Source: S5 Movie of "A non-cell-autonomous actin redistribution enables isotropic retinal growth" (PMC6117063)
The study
The authors measure cell and tissue geometry in 3D while the retina, a pseudostratified epithelium curved into a cup around the lens, proliferates, and ask how cell shape, actin and proliferation relate to tissue shape.

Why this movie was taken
It compares living zebrafish embryos, a control (left, labelled hdac1+/-) and a mutant lacking histone deacetylase 1 (right, labelled hdac1-/-). From earlier work, mutant retinal cells keep proliferating and do not enter differentiation. Both embryos were injected with Ras-GFP RNA, which labels cell membranes uniformly (gray). The basal side of the epithelium faces the lens; the apical side, where cells divide, is the outer side. Light sheet time lapse; the clock (h:min and hours post fertilization, hpf) is printed in the left panel and runs from 00:00 (30.0 hpf) to 18:00 (48.0 hpf), about 15 min per frame judging from the frame count. Scale bars 50 µm.

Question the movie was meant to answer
How do the shape and thickness of the retinal neuroepithelium, and the shape of its cells, compare over time between control and mutant?

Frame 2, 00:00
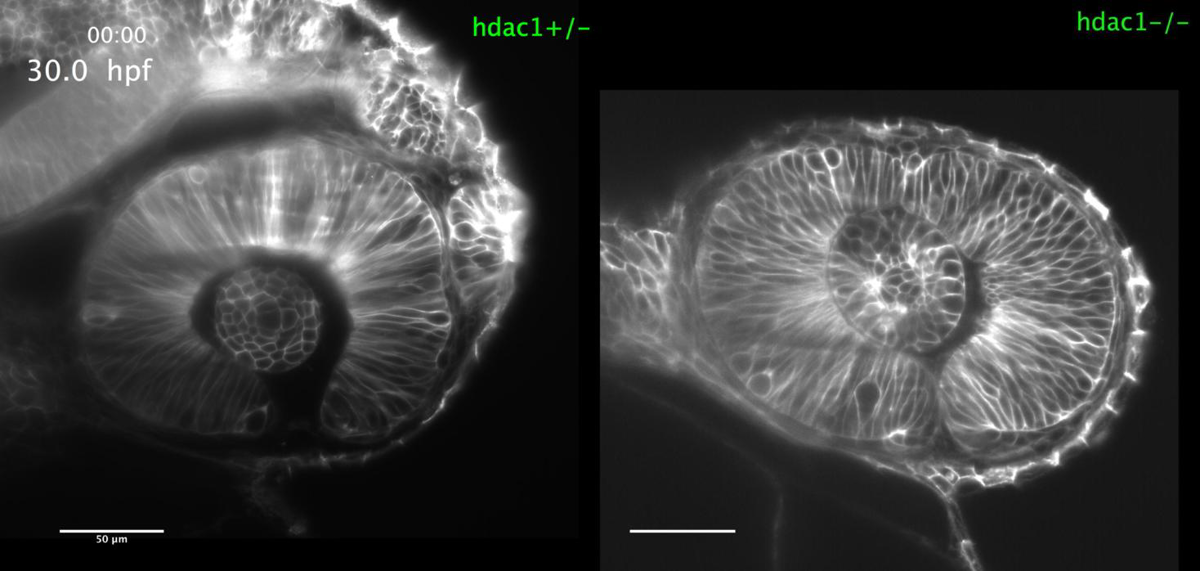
The retinal neuroepithelium is a single layer of progenitors, each stretched between a basal attachment facing the lens and an apical attachment at the outer surface of the cup. Because the nuclei sit at different depths, the layer is pseudostratified. In this tissue nuclei are known to move apically before mitosis, where cells round up and divide, and daughters then re-extend. Proliferation therefore adds cells that must be accommodated by more surface, a thicker layer or narrower cells. Normally, progenitors begin leaving the cycle around this stage; in other work neurons appear after 28 hpf and neurogenesis has spread through the ventronasal retina by 35 hpf (PMC4823885). Without Hdac1 they keep dividing, so the comparison asks what continued proliferation does to tissue and cell shape.

At 30 hpf both retinas are already cups around a cellular lens, and the Ras-GFP-labelled membranes run radially as slender, mostly straight profiles, with no neuronal layers visible. Large rounded cells at the apical margin, in both embryos, are probably in mitosis. The mutant also holds one swollen cell, about 12 µm wide, halfway through its ventral layer, away from the apical surface. The control cup is open ventrally at the optic fissure; the mutant's fissure is a narrower cleft, perhaps only because the plane differs. The control layer is an even 47–53 µm deep, whereas the mutant's runs from only about 30 µm dorsally to 60–70 µm at the sides. The mutant lens abuts or overlaps its basal surface here, so this unevenness probably reflects an oblique section, and its depth cannot yet be compared.

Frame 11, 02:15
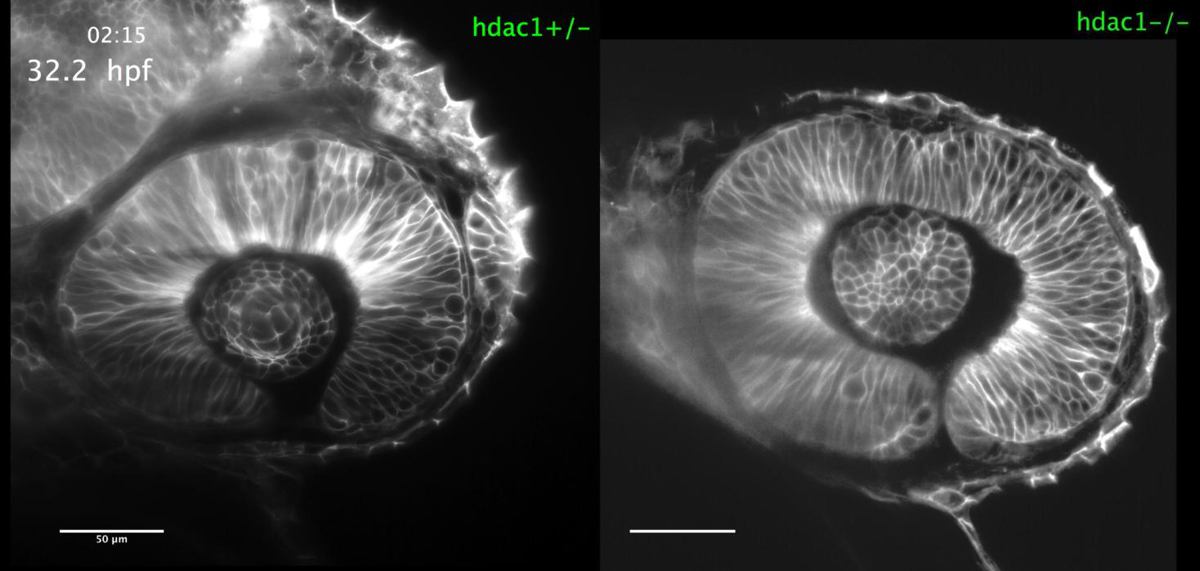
Progenitors in both retinas keep cycling within a pseudostratified layer, and the mutant's dorsal layer briefly folds inward. In the control, rounded cells appear at the apical surface and disappear again within 15–30 min; a touching pair at 00:15, probably fresh daughters, is gone by 00:45, and others round up beside it later. This fits cells rounding for mitosis and daughters rejoining the columnar layer, though some may simply leave the plane.

In the mutant, an apical indentation dorsal to the lens sharpens into a narrow cleft by 01:30. At 01:45–02:00 rounded cells lie below its tip, more than halfway toward the basal surface, and radial cells on either side bend around them. By 02:15 they are gone and only a shallow dip remains. A cell rounding for division at the base of an existing indentation could produce this; so could local crowding. The swollen cell in the ventral layer is still present, far longer than the mitotic rounding seen here.

Elsewhere tissue shape has not clearly diverged: apart from a thin dorsal mutant layer (about 37 µm), both are roughly 50–60 µm deep with mostly straight cells. The control cup is about 8% wider in section, which could reflect added cells but also a shifted plane. The mutant lens now stands clear of the basal surface and rounded fissure lips nearly meet ventrally, probably mainly through drift, so the uneven mutant depth at the start owed much to an oblique section.

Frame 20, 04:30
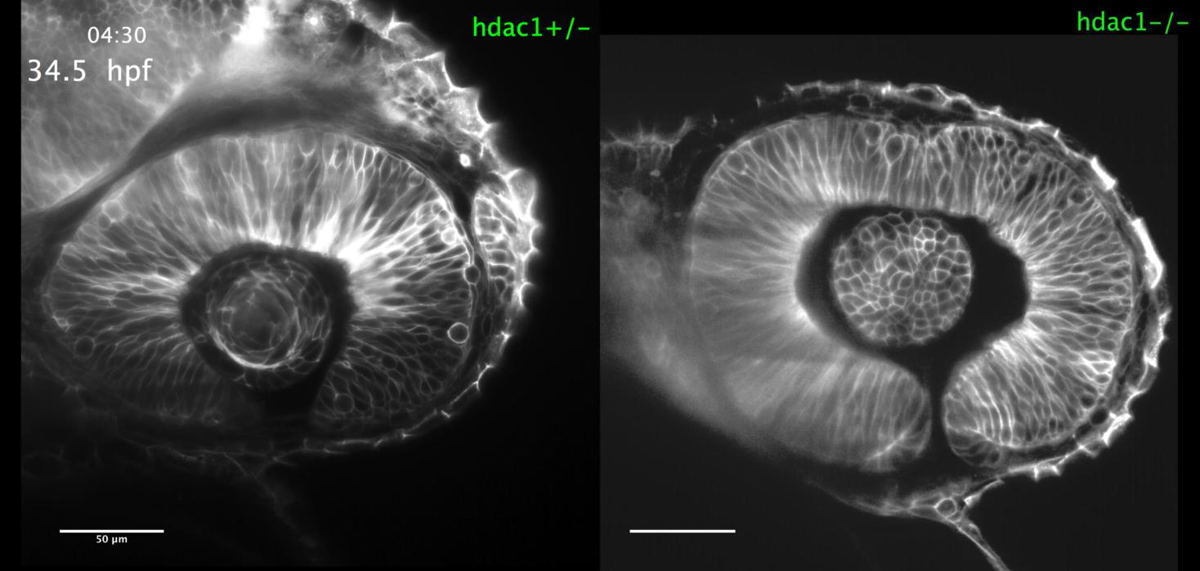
Both retinas are still adding cells through apical divisions without losing their columnar organization. In the control, touching rounded cells at the apical surface at 03:15, probably sister cells, have gone by 03:45, and new round cells stand there at 04:30. This turnover matches the earlier pattern of rounding, division and re-extension. One round control cell appears near the basal surface at 03:30 and is gone 15 minutes later; it could be a rare misplaced mitosis or a cell passing through the plane. The mutant also gains and loses apical round cells, so division persists, but one section cannot compare rates. Its swollen ventral cell lasts until about 03:00.

The control section widens by about 8%, and its layer reaches about 66 µm on the temporal side but only 51 µm dorsally, as would happen if temporal progenitors elongate or are cut more obliquely. The mutant is roughly 45 µm deep dorsally and 50–56 µm at the sides, with mostly straight cells. Its basal cavity widens and the fissure lips separate again, so their earlier contact was not stable fusion. Small shifts in plane could explain either trend. The mutant's dorsal indentation persists but stays shallow, without the deep cleft seen at 02:00.

Control lens cells now form smoother concentric arcs, probably elongating fibres, whereas mutant lens profiles remain polygonal; section angle could contribute.

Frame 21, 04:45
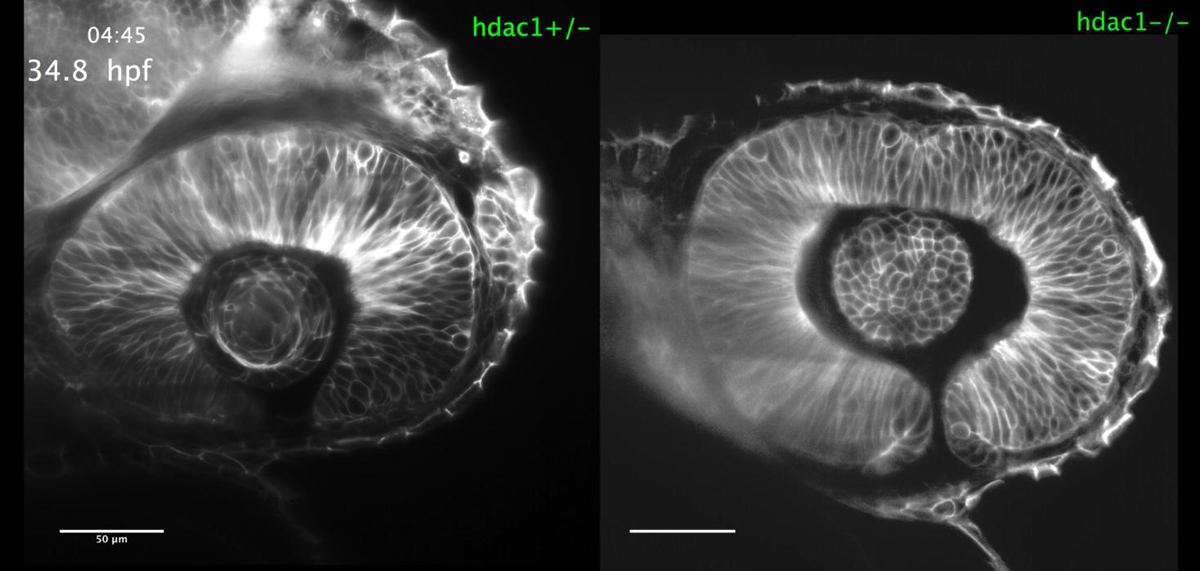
Progenitors in both retinas keep passing through apical mitosis, while the epithelium itself holds its shape over these 15 minutes. In the control, one large round cell on the apical side next to the surface ectoderm is replaced by a smaller round profile at nearly the same place. It has probably divided, with one daughter in view, though a slight change of plane could also make it look smaller. The round cells just dorsal to it give way to a short row of teardrop-shaped cells with swollen apical ends and thin basal stalks, as expected for nuclei sitting near the apical surface before or after division. Another cell has newly rounded up at the dorsal apical edge.

The mutant shows the same behaviour: newly round cells appear at two apical sites, while a dorsal one persists. Its layer depth, mostly straight radial cells and separated fissure lips are unchanged, so continuing division has not yet visibly altered its architecture relative to the control.

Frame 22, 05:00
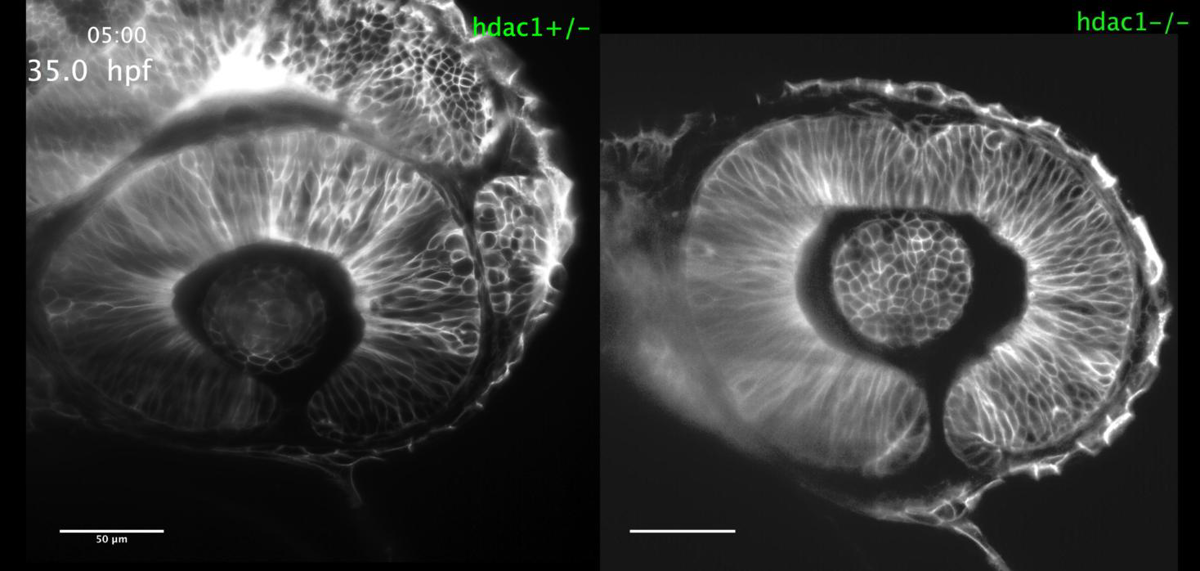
The control embryo has mostly shifted in the light sheet rather than remodelled. Within 15 minutes a broad field of brain cells comes into view, the cell cluster between eye and skin, probably the olfactory placode, turns from a thin row of columnar cells into a thick, rounded mass, and the lens changes from concentric arcs to a dim, polygonal cell mosaic. My earlier contrast between arc-like control and polygonal mutant lens cells therefore probably reflected section depth, not a difference in fibre elongation.

Individual control cells cannot be followed across this jump, nor can the narrower fissure be read as closure. Still, the new level shows the same organization: slender radial progenitors in a layer roughly 53–65 µm deep, with several large rounded cells clustered apically next to the placode, probably in or near mitosis.

The mutant plane is steady, so its changes are more reliable. Apical round cells present at 04:45 have gone and others appear, consistent with continued division. Its dorsal apical dip becomes a somewhat clearer notch, still shallower than the cleft at 02:00, while layer depth and the straight radial cells are unchanged.

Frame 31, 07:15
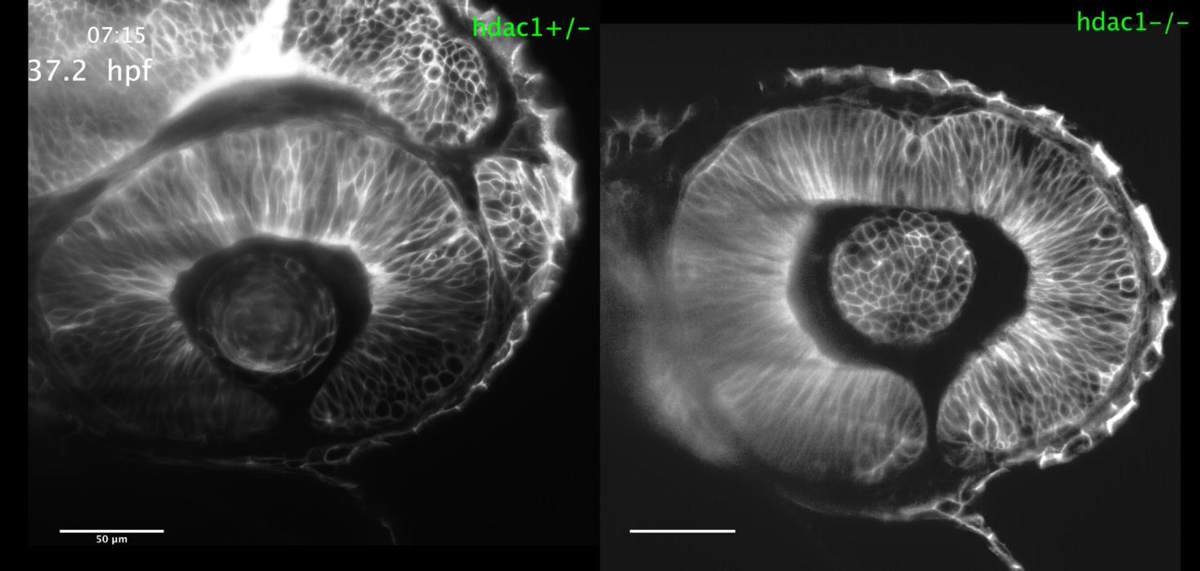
Progenitors in both retinas keep passing through apical mitosis, and the mutant's dorsal notch repeatedly deepens and relaxes. It pinches into a cleft with rounded cells below its tip at 05:15, carries a large round cell at its base at 06:00, broadens again from 06:15 to 07:00, and narrows once more around a rounded cell at 07:15. With the similar episode at 02:00, this suggests that cells rounding for division drag or press on a lasting weak spot; crowding from proliferation might explain why the spot is there. Round cells turn over elsewhere in the mutant too, including bright ones in a fissure lip at 05:45 and others at the nasal apical surface at 07:15.

In the control, the rounded cells beside the olfactory placode give way by 05:45 to a tight cluster of smaller ones. From 06:00 to about 07:30 small, round, bright profiles, many only about 4–6 µm across, lie between slender cells there and extend to mid-depth, while a large round cell beside them at 06:45 is gone by 07:00. Some may be daughters, but bodies this small and this far from the apical surface could also be fragments of dying cells; nothing here marks death.

Elsewhere, layer depth has changed little (roughly 54–64 µm control, 44–60 µm mutant), and radial cells remain slender and mostly straight. Concentric lens arcs return in the control, but its changing section still prevents a comparison of fibre growth.

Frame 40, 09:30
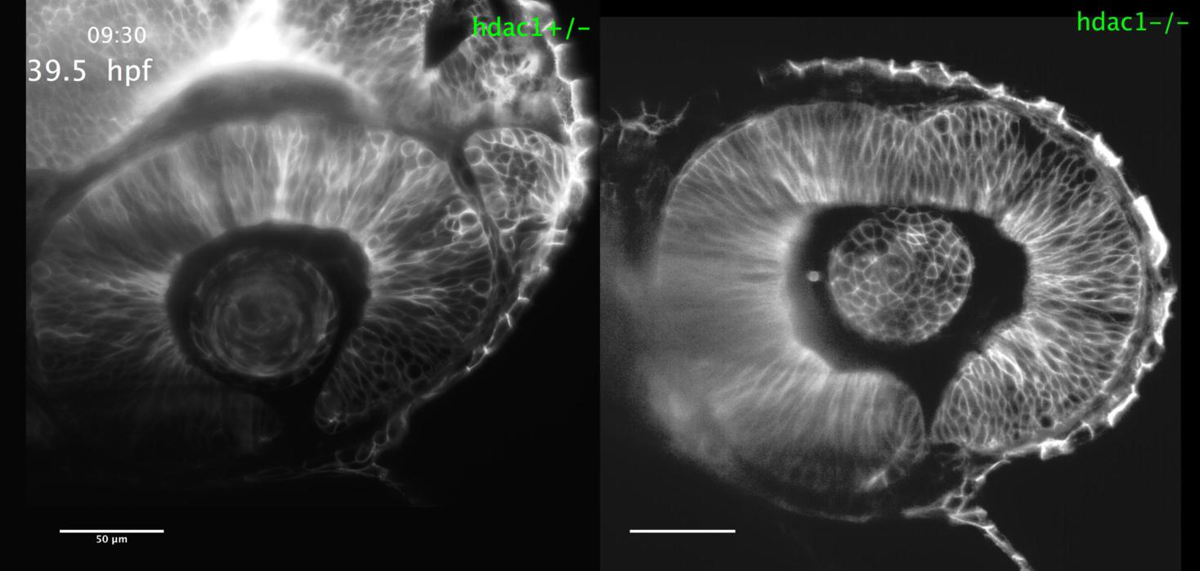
Progenitors in both retinas keep dividing at the apical surface, and the mutant's dorsal notch goes on deepening and relaxing with them. A rounded cell sits at or beside its base at 07:45–08:00, 08:30 and 09:00–09:15; by 09:30 it has gone, leaving a broader, shallower notch. The indentation itself lasts through every cycle, so mitotic rounding probably exaggerates it without creating it. Bright round cells at the mutant's nasal apical surface at 09:15 are gone 15 minutes later, as expected for brief mitotic rounding. A different kind of round body, pale and about 10 µm across, lies near the basal surface of the ventral nasal layer from 08:30 to about 09:15. Its position and persistence do not fit apical mitosis; a swollen or dying cell is possible. A small bright sphere also appears in the mutant's lens–retina gap by 09:15, perhaps debris or a free cell.

In the control, the plane shifts at 08:15. A pair of rounded cells appears beside the olfactory placode at 08:45 and a cluster of smaller ones occupies that region by 09:30. These are probably recent daughters, though dying cells or the changed plane could contribute.

Both layers remain about 45–65 µm deep with slender, mostly straight radial cells, and neither shows clear neuronal layers. Nine hours in, continued proliferation without Hdac1 has not clearly changed overall architecture.

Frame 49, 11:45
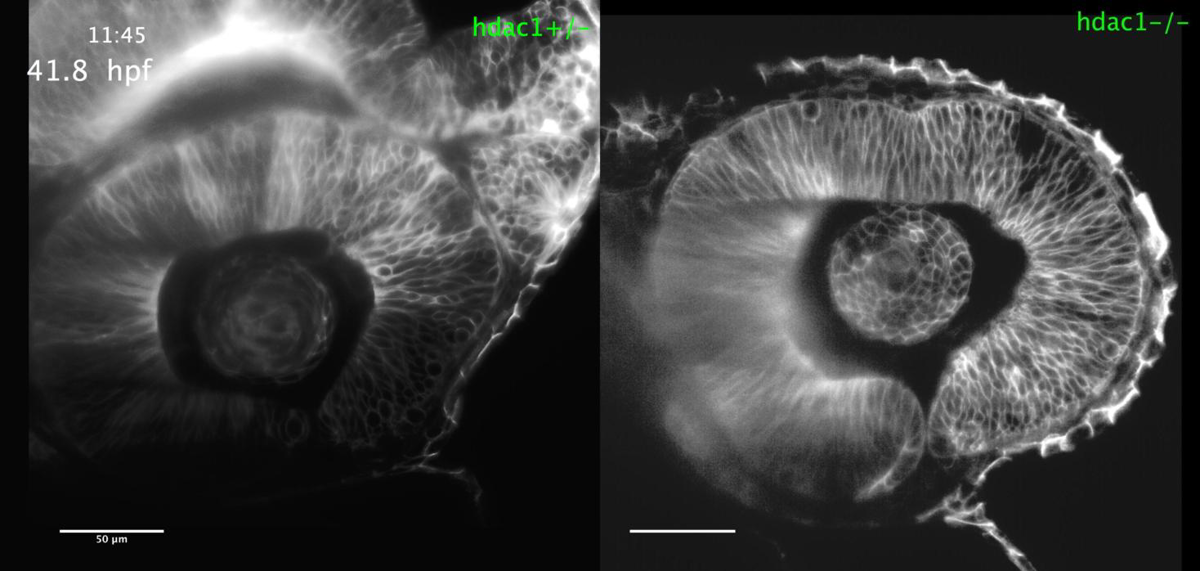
Progenitors in the mutant keep dividing in an otherwise stable epithelium. Rounded cells appear and vanish along its dorsal apical surface; two large ones beside the notch at 11:15 are gone by 11:45, when another stands farther along the layer. The notch stays shallow, so repeated rounding nearby does not drive lasting infolding. Layer depth is about 46 µm dorsally and 56 µm nasally, with slender, mostly straight cells.

In the control, the rounded cluster beside the olfactory placode shrinks to one prominent cell by 10:15 and is no longer evident by 10:45, consistent with daughters re-extending. Between 10:45 and 11:00 the plane jumps, so the deeper dorsal layer (from about 52 to 60 µm) cannot be read as growth. The new level shows placode cells converging on a focus at the skin, probably their apical ends. An oval cell body near the control's basal surface at 11:30–11:45 could be an early ganglion cell or simply a progenitor with a basal nucleus; no distinct neuronal layer is visible.

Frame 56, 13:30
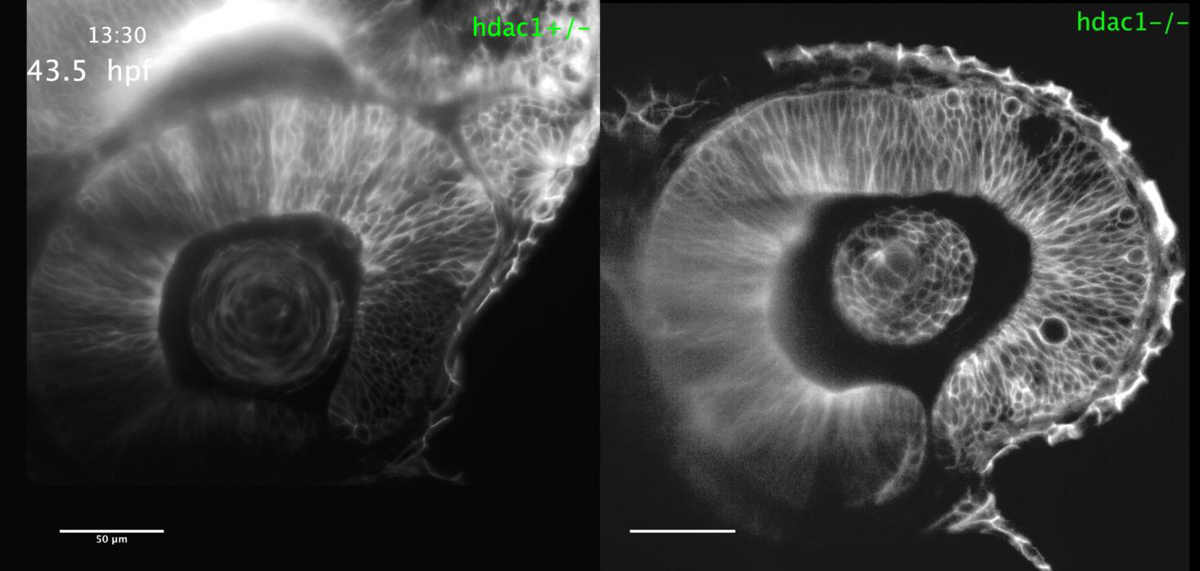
The control retina may be starting to produce its first neurons, while mutant progenitors go on dividing within a columnar layer. From about 13:00, several rounded cell bodies sit at the control's basal surface beside the lens, where newborn ganglion cells are known to settle; basal nuclei of progenitors would look similar, and no distinct layer has formed. The single oval cell noted there at 11:45 is lost by 12:15, so it was weak evidence. Apical division continues too: a rounded pair at 13:15 is gone by 13:30. The control lens section enlarges and its fibre arcs sharpen, probably mostly through drift.

In the mutant, apical round cells come and go, and the dorsal notch has largely flattened, arguing against progressive folding. One round body midway through the ventral nasal layer is faint at 13:00, then enlarges and sharpens to about 13 µm by 13:30, larger than the apical mitotic cells. The plane is steady, so it probably swells or drifts into focus here; it could be a misplaced mitosis or a swollen, dying cell, like the pale body seen in this part of the layer at 08:30. Layer depth (about 48 µm dorsally, 57 µm nasally) and the slender radial cells are otherwise little changed.

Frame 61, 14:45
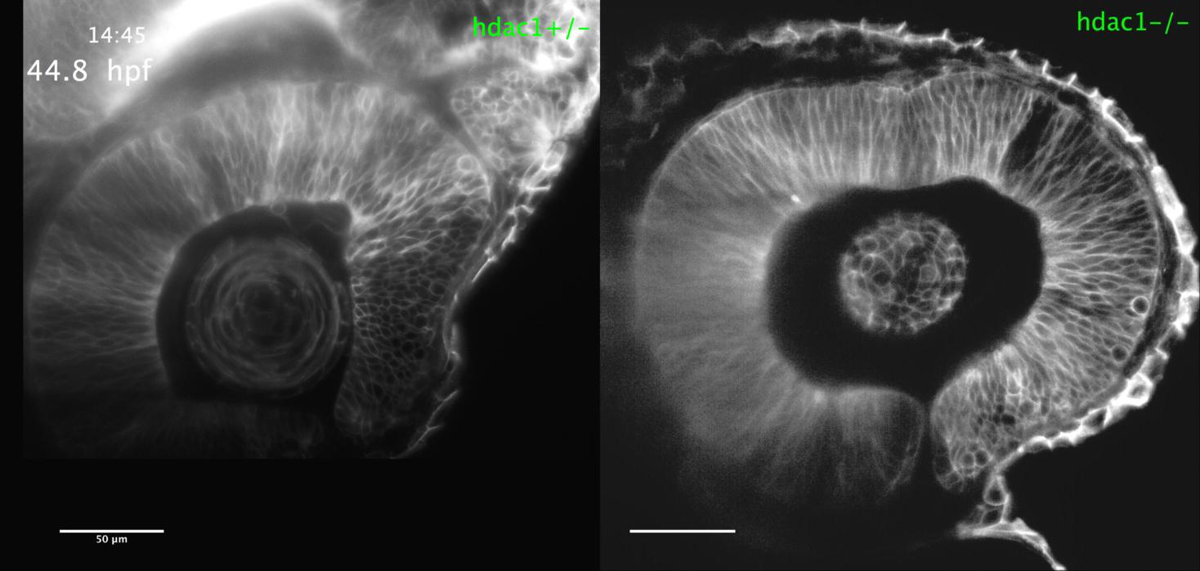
Mutant progenitors keep dividing in a layer that remains columnar. Before the mutant's plane jumps at 14:15, rounded cells turn over along its nasal apical surface, and several occupy the fissure lip at 14:00. In the new plane, a bright round cell appears apically at 14:45, probably entering mitosis. The smaller lens section and the apparent loss of the large round body follow from the jump. That body had lasted about an hour, much longer than the mitotic rounding seen here, so a swollen or dying cell is now likelier than a misplaced mitosis.

A slight dorsal apical dip is visible at the new level, so its earlier flattening may have been depth-dependent. The dark dorsal wedge is probably a group of poorly labelled cells. Depth is about 47–55 µm, with straight radial cells.

The control changes little (roughly 57–60 µm). Faint outlines at its dorsal basal corner lie within the lens–retina gap, so some cells I suggested were newborn neurons may instead be hyaloid vessel cells; differentiation remains unproven.

